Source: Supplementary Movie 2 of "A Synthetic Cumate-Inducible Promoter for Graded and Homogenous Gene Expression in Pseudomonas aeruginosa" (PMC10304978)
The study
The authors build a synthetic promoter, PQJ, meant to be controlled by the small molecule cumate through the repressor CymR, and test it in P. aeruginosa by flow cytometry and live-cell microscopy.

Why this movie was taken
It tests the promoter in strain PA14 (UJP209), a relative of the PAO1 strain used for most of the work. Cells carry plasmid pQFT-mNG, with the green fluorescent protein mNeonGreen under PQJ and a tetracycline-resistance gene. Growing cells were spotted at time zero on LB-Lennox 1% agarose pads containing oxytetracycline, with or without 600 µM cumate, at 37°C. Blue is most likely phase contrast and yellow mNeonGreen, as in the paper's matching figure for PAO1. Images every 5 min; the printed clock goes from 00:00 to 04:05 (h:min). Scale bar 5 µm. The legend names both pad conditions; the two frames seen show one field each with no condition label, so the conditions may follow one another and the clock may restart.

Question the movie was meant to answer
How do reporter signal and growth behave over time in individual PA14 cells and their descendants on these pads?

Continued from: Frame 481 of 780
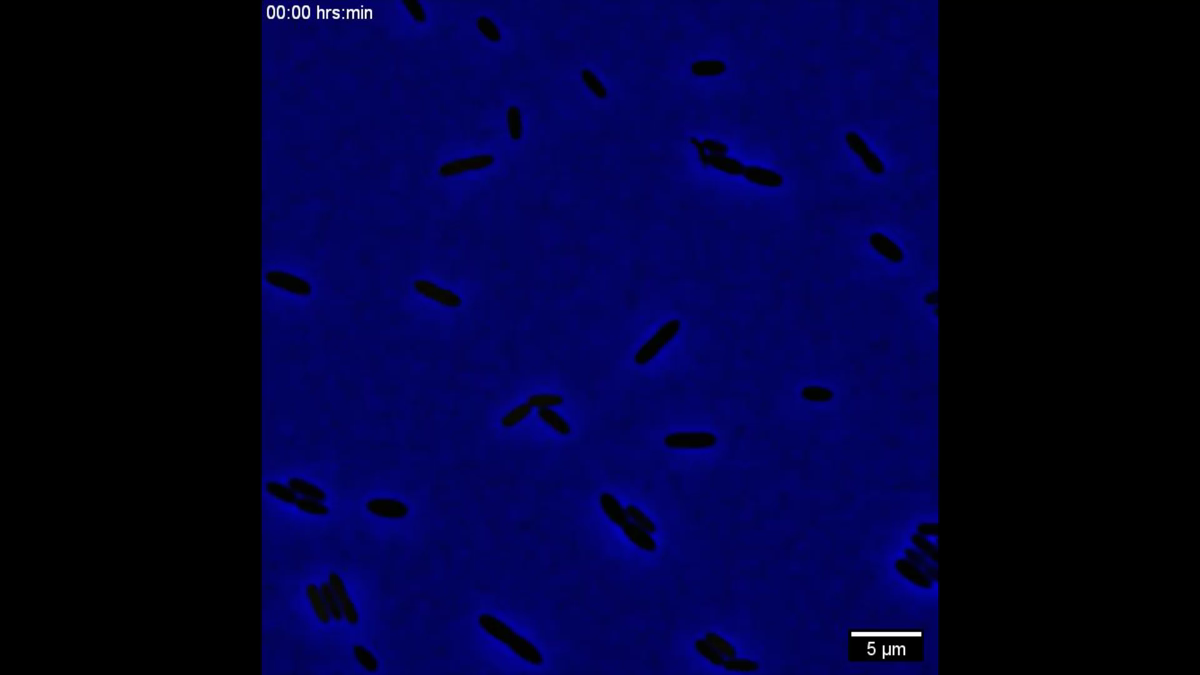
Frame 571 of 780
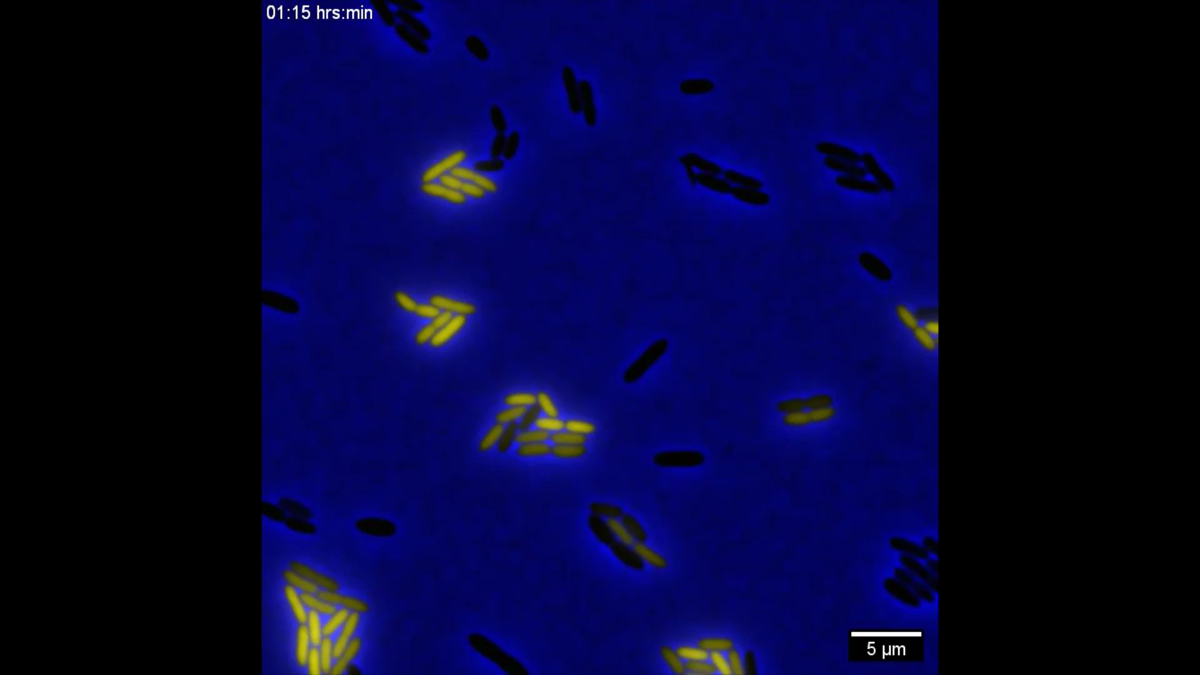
Cumate is switching PQJ on in PA14, so the control's darkness reflects repression rather than a faulty reporter. The founders that were faintly fluorescent at the start are clearly brighter by 00:10 and brighten steadily into bright microcolonies by 01:15, implying rapid cumate entry, CymR release and fluorophore maturation, with synthesis outpacing dilution by growth. The central trio reaches about 12 cells, a doubling time of roughly 35 to 40 minutes, so expression has no large visible cost so far.

Induction is uneven. One founder at the right, first detectable around 00:15 to 00:20, yields two daughters that are nearly alike at 00:50 and then part: one brightens severalfold while its sister's pair stays dim, probably through unequal plasmid inheritance or differing expression. Copy number of multicopy plasmids varies widely between sister cells in E. coli (PMC10960800).

Solitary dark rods do not lengthen measurably; oxytetracycline may be blocking translation where the plasmid is absent. A few dark lineages do divide, including one that reaches four cells by 00:50 and gains about half again in area by 01:15, doubling about every 45 minutes. They may have lost the plasmid and be using up inherited resistance protein, or carry a defective reporter.

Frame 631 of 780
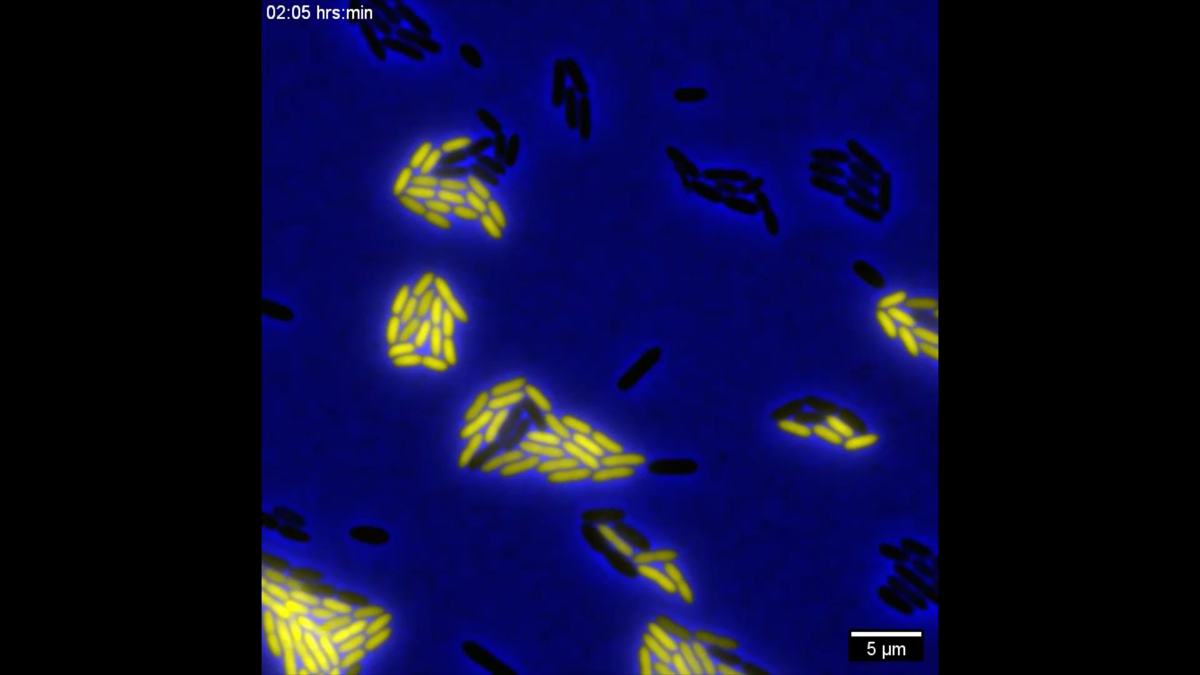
PQJ stays on with cumate. Most expressing PA14 cells have brightened since 01:15 while still dividing, so mNeonGreen synthesis outpaces dilution. The central microcolony and the bright one beside it both grow about 2.5-fold in area in 50 minutes, giving doubling times of about 36 to 38 minutes. That is close to the control's fast lineages, so any cost is modest, and these few lineages cannot establish it.

The sister lineages at the right diverge further: one brightens to several times its 01:15 level while the other divides and stays dim, holding near its earlier level until about 02:00 and only then dropping slightly. Pure dilution after plasmid loss should have halved it sooner, so some synthesis may continue there, unless glow from bright neighbours masks the fall. The dim cells inside the central microcolony likewise divide and stay dim, despite sharing cumate with bright neighbours. Few plasmid copies or weak expression fit both cases, and plasmid loss hidden by that glow remains possible.

Several dark lineages nearly double, so some may keep resistance but carry a defective reporter; prolonged growth on inherited resistance is less easily explained. Solitary dark rods do not lengthen, consistent with blocked translation or damage.

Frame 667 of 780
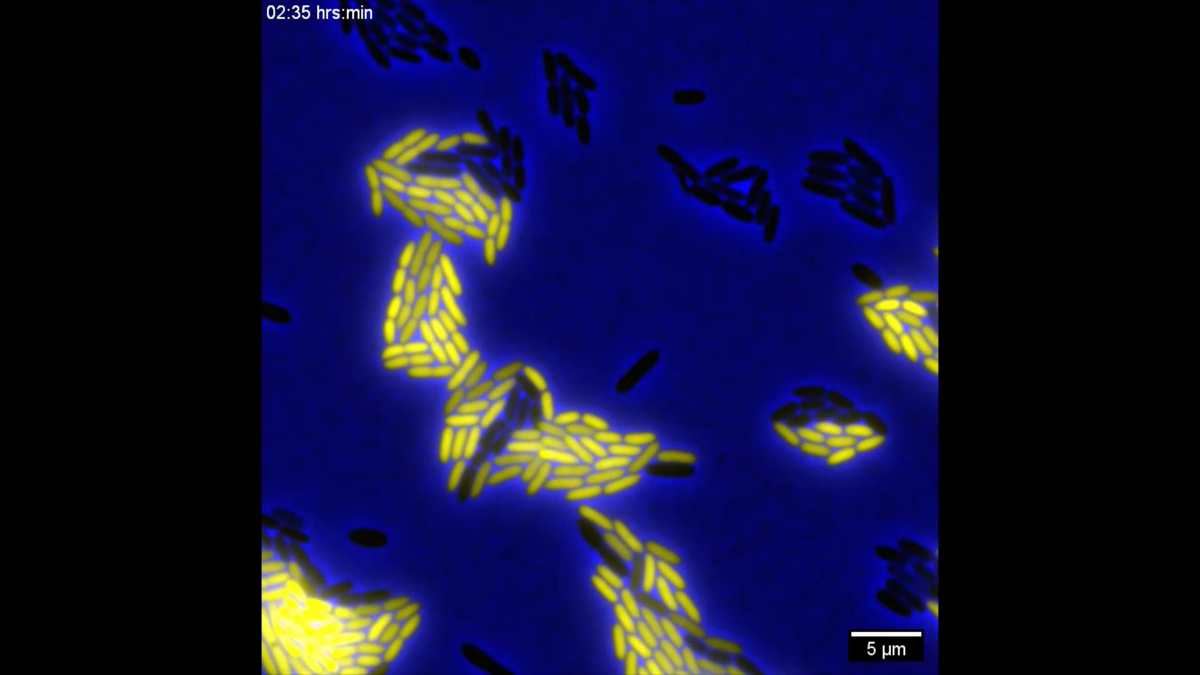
With cumate still present, PQJ stays active and the bright PA14 lineages dominate: three microcolonies join end to end, the lower pair by 02:25 and the upper by about 02:35, while the lower mixed group meets the colony below it. The bright area of this chain grows about 1.8-fold in 30 minutes, as fast as the control, so no cost is evident. The lower-left interior becomes much brighter, probably because cells are stacking as pressure builds, so this need not mean higher expression per cell.

Most dark lineages fall behind. In the split family at the right, bright cells about double while their dark relatives gain fewer and now fade further. The isolated eight- or nine-cell dark group gains only about a third in area and the dark group near the right edge about a fifth, although both nearly doubled in the previous 50 minutes. Slowing after several divisions favours plasmid loss with inherited resistance running out, and weakens my suggestion of a defective reporter with resistance intact, at least in those groups.

In the lower mixed group, two dark rods disappear, one by 02:15 and another by 02:25, and bright neighbours then occupy the space. Lysis or detachment could explain this; neither is seen directly.

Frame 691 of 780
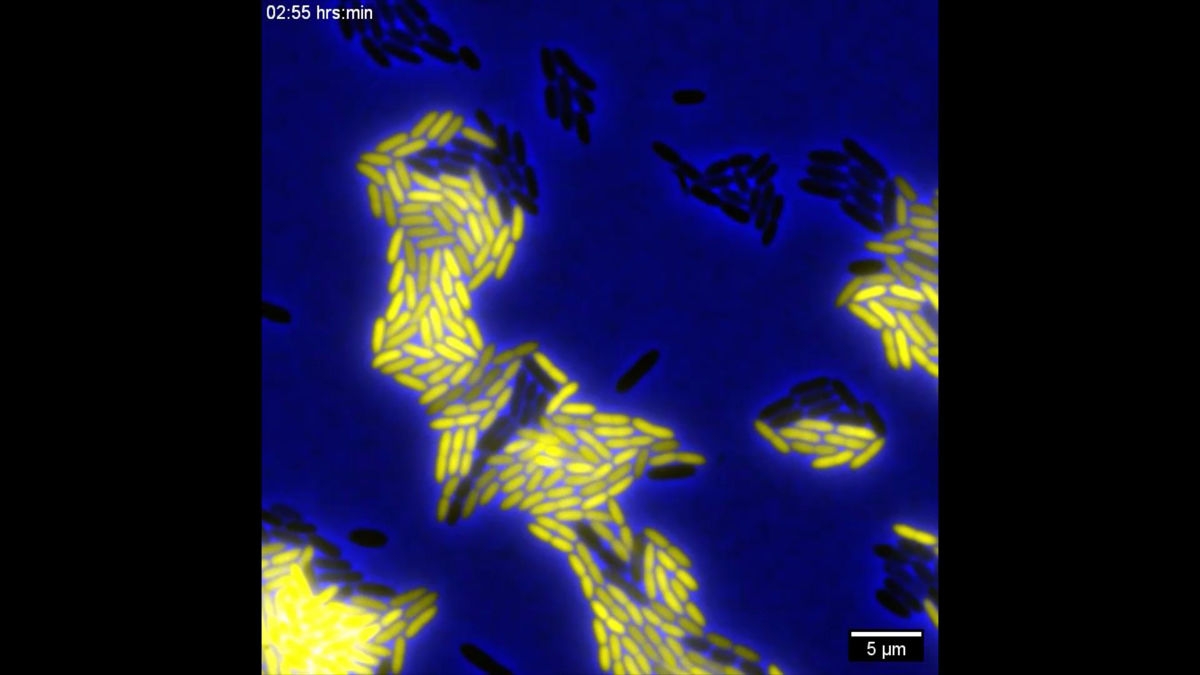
PQJ stays on with cumate, and the growing mNeonGreen-positive PA14 lineages are now closing the gaps between colonies. The lower mixed group meets the central chain at about 02:40 to 02:45, the narrow junction between the upper two microcolonies fills with rods by 02:50, and the chain gains very roughly a third more cells in 20 minutes, still close to the control's pace. Near the chain's lower centre, rods overlap and blur, and the lower-left interior grows brighter still, again probably from stacking.

No dark cell visibly switches on. Bright rods at the right edge, evident by 02:45, enter from beyond the field. Bright cells instead enclose dark relatives, so non-expressers become trapped inside as a shrinking share, consistent with oxytetracycline favouring plasmid carriers.

Dark lineages are not all arrested: the branched group at the upper right gains a few cells and folds into its central gap, and the dark side of the split family still enlarges. Leftover resistance or a defective reporter remains possible there. Solitary dark rods do not lengthen.

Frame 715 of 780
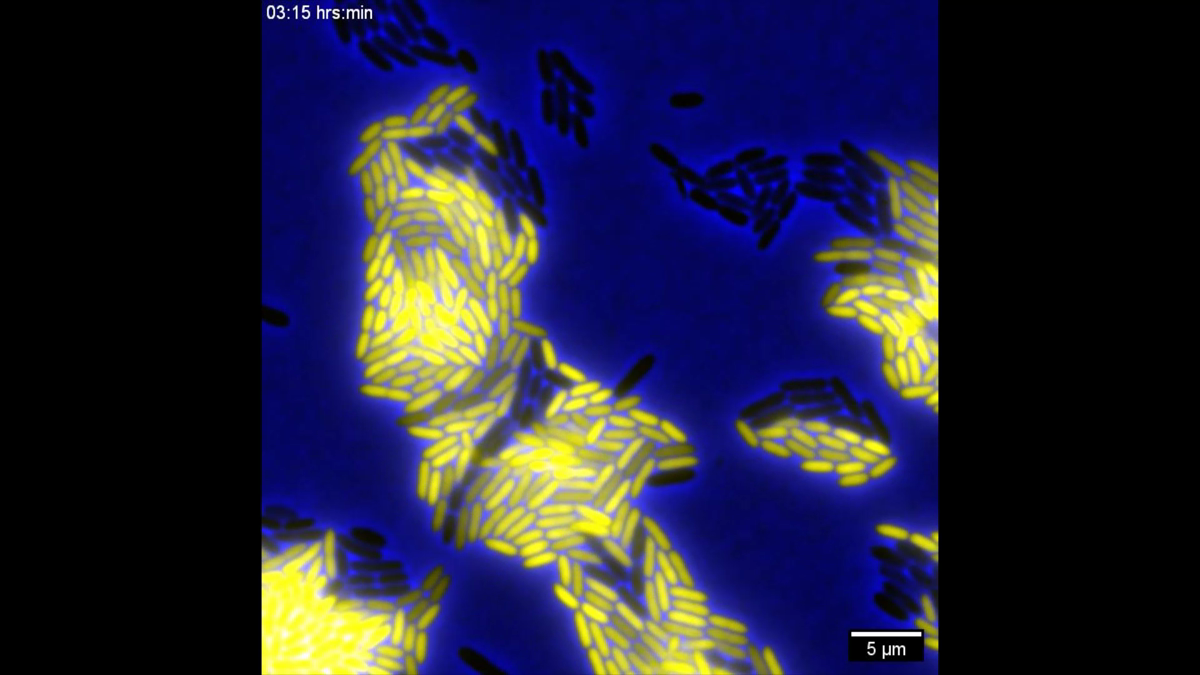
With PQJ still on, the mNeonGreen-positive PA14 lineages are now crowded enough to grow upward as well as outward. In the upper chain, rods fill the remaining waist, most abruptly along its right flank between 03:05 and 03:10, and by 03:10 to 03:15 outlines in the middle cross and blur as the patch brightens. Single-layer rods at the edges keep about the same brightness, so stacked cells adding their light explain this better than a surge in promoter activity. Their steady level suggests that synthesis now roughly balances dilution, although display saturation could hide a rise. Interior cells probably buckle out of the plane when pushing neighbours aside becomes harder; the overlapping patch lower in the chain enlarges too.

In the split family, the bright side again gains more cells than the dark side. The branched dark group spreads enough to meet its dark neighbour, yet the eight- or nine-cell group remains stalled despite free space, consistent with oxytetracycline limiting that lineage. No dark lineage visibly switches on.

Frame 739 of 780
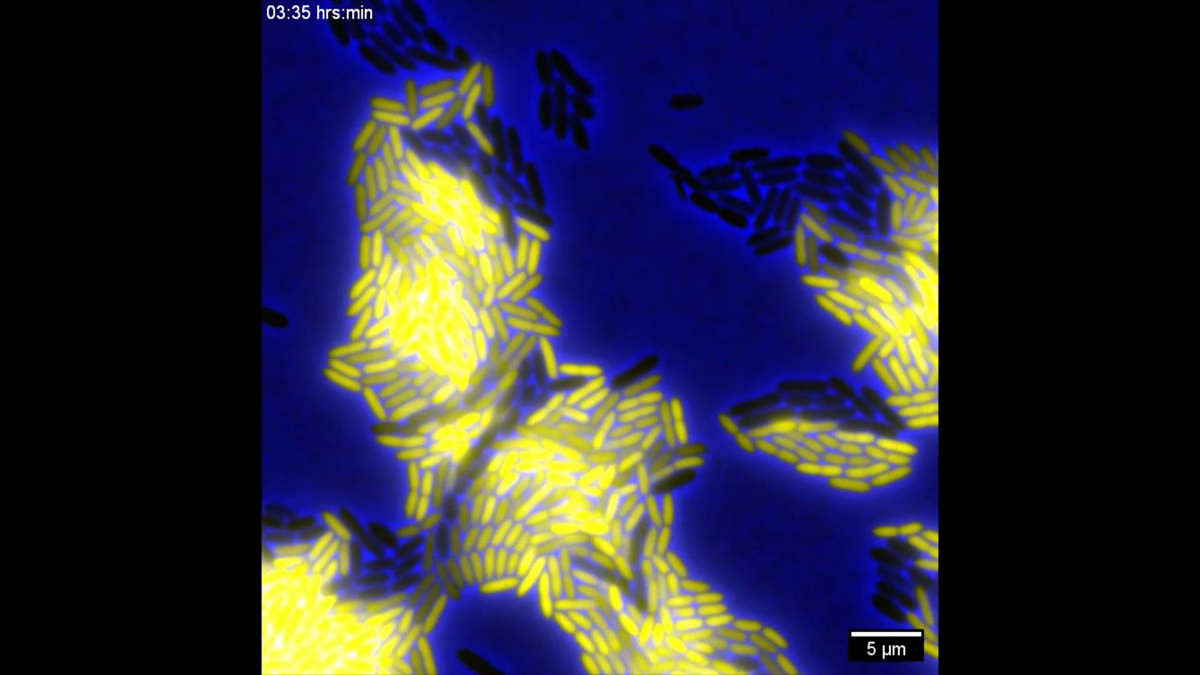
Crowding is now forcing the mNeonGreen-positive PA14 cells into a second layer at several sites, while cumate keeps PQJ on. Around 03:20 new overlapping patches appear near the head of the upper chain and at its lower junction. By 03:35 the upper patch nearly meets the older central one, which has lengthened from roughly 6 to 9 µm. This takes less than one generation, so more bottom-layer cells are probably buckling upward, adding to division within the second layer. Single-layer edge cells are no brighter, and some look slightly dimmer, again favouring stacked light over rising expression.

Growth also joins colonies: dim rods bridge the lower-left colony to the chain by 03:20 to 03:25, and rods behind that contact pack into a side-by-side palisade. By 03:35 the split family touches the right-edge colony, whose bright cells also press around the neighbouring dark group. The eight- or nine-cell dark group and the solitary rods remain stalled beside open pad, and no dark lineage switches on, so prolonged cumate exposure does not rescue them.

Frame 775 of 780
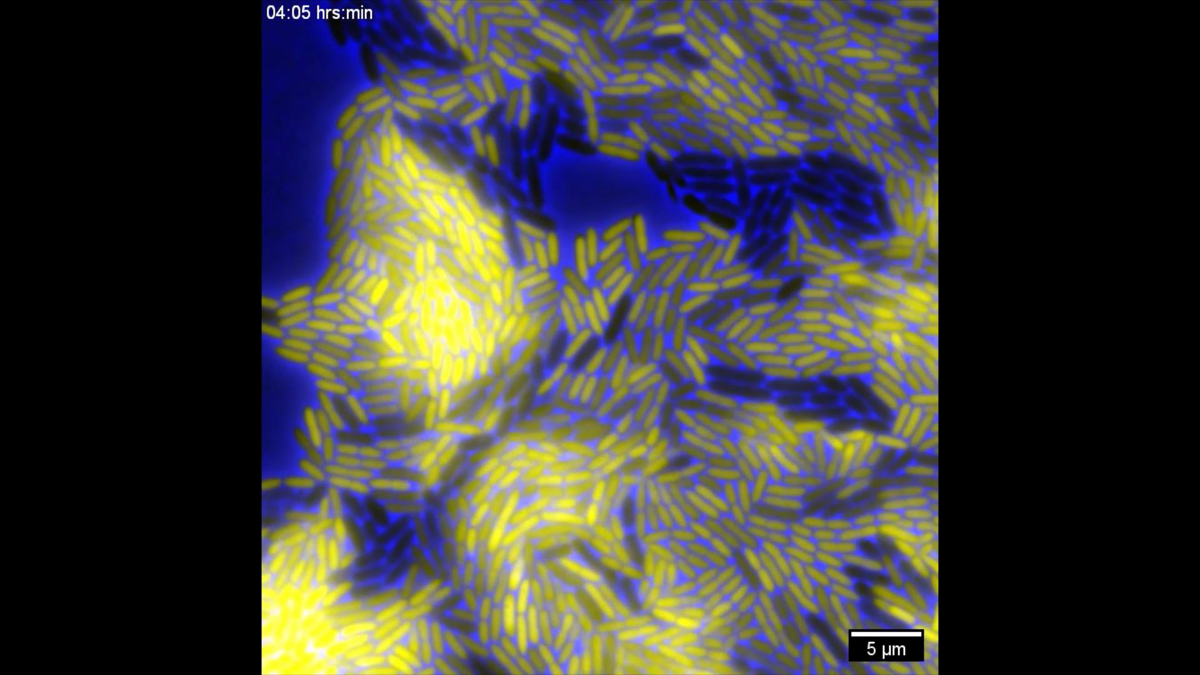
With cumate PQJ remains on, and the mNeonGreen-positive PA14 cells rapidly close over most of the pad. Sheets from beyond the field arrive by 03:50, fill the lower gap by 04:00, and advance at the top by nearly 20 µm between 03:55 and 04:00. Local elongation cannot do that. Stacked patches meanwhile spread into resolvable single rods, especially at the right and lower centre, so release of stored pressure probably contributes; twitching or a liquid film might too. The upper chain, the branched dark group and the split family stay recognisable and almost in place, so this is real movement, like the control's late collapse.

Many single-layer rods are dimmer than at 03:35. Around the split family their displayed level falls by nearly a third, and the decline begins there by 03:45, before the new sheets arrive. Dimmer arrivals and lost stacked glow explain some of the later drop, but slower synthesis or oxygen-limited mNeonGreen maturation is possible.

The stalled dark group is pressed against the upper chain and the solitary rod beside it disappears into the sheet. No dark lineage visibly switches on: cumate opens PQJ in most growing cells, but not all.

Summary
In P. aeruginosa PA14, CymR probably holds PQJ off until cumate enters the cell and makes it release the DNA. mNeonGreen brightness then reflects synthesis against dilution by growth. In the first series, labelled no cumate, fast lineages doubled about every 35 to 38 minutes, merged and overlapped from about 02:35, and covered nearly the whole field by 04:05 without mNeonGreen visible at normal contrast. Raised contrast shows one lineage with a very faint, inherited leak.

On 0.6 mM cumate, four or five founder groups were already faintly fluorescent at 00:00, probably because induction began just before imaging, and they formed bright microcolonies by 01:15. Measured expressing lineages doubled in roughly 36 to 40 minutes, joined from 02:25 and stacked as crowding built. By 04:05 they filled most of the field, many single-layer rods being dimmer than at 03:35.

Some cells stayed dark and some branches stayed dim. Solitary dark rods never grew; two dark groups grew for about three doublings and then nearly stopped, consistent with plasmid loss and oxytetracycline inhibition, although a few dark lineages kept dividing. No dark lineage visibly switched on.

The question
The movie answers the reporter question clearly and the growth question partly. Without cumate, PQJ yields no mNeonGreen visible at normal contrast through 04:05 (frames 91 to 385); the faint leak in one lineage is only a few percent of induced brightness, if both series are displayed alike. With cumate, many growing lineages express it and pass expression to descendants (frames 481 to 775).

Expressing lineages grow nearly as fast as the control's fast lineages, so any burden looks small. Few lineages, merging, stacking and cells entering the field prevent a more precise comparison. Expression is uneven: families split into bright and dim branches (frames 571 to 667), and dark groups persist at 04:05.

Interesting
Dark groups arise beside bright ones sharing the same cumate. Plasmid loss with inherited resistance protein running out is the preferred explanation, and the movie's legend reaches the same reading: early growth near 45 to 50 minutes per doubling, then near-arrest after about three doublings, is what dilution of a resistance protein would produce. The dim branches did not dim as fast as pure dilution predicts, so few plasmid copies or weak expression may apply there, unless neighbouring glow hides the fall. A constitutive second fluorophore on the plasmid, or a chromosomal PQJ reporter, would separate these.

Solitary rods do not lengthen, or do so only slowly, on both pads while neighbours thrive. The contrast is clear, but its cause is uncertain: oxytetracycline inhibition, damage or dormancy. Pads without antibiotic, viability staining and drug washout would test this.

Large gaps close within five minutes late in both series, much faster than doubling allows. In both, cells elsewhere in the sheet keep their places across the step, so the movement is real and not a field shift. Stored pressure, twitching or liquid flow could drive it. Imaging every few seconds, pilA mutants (lacking type IV pili) and tracer beads would distinguish them.

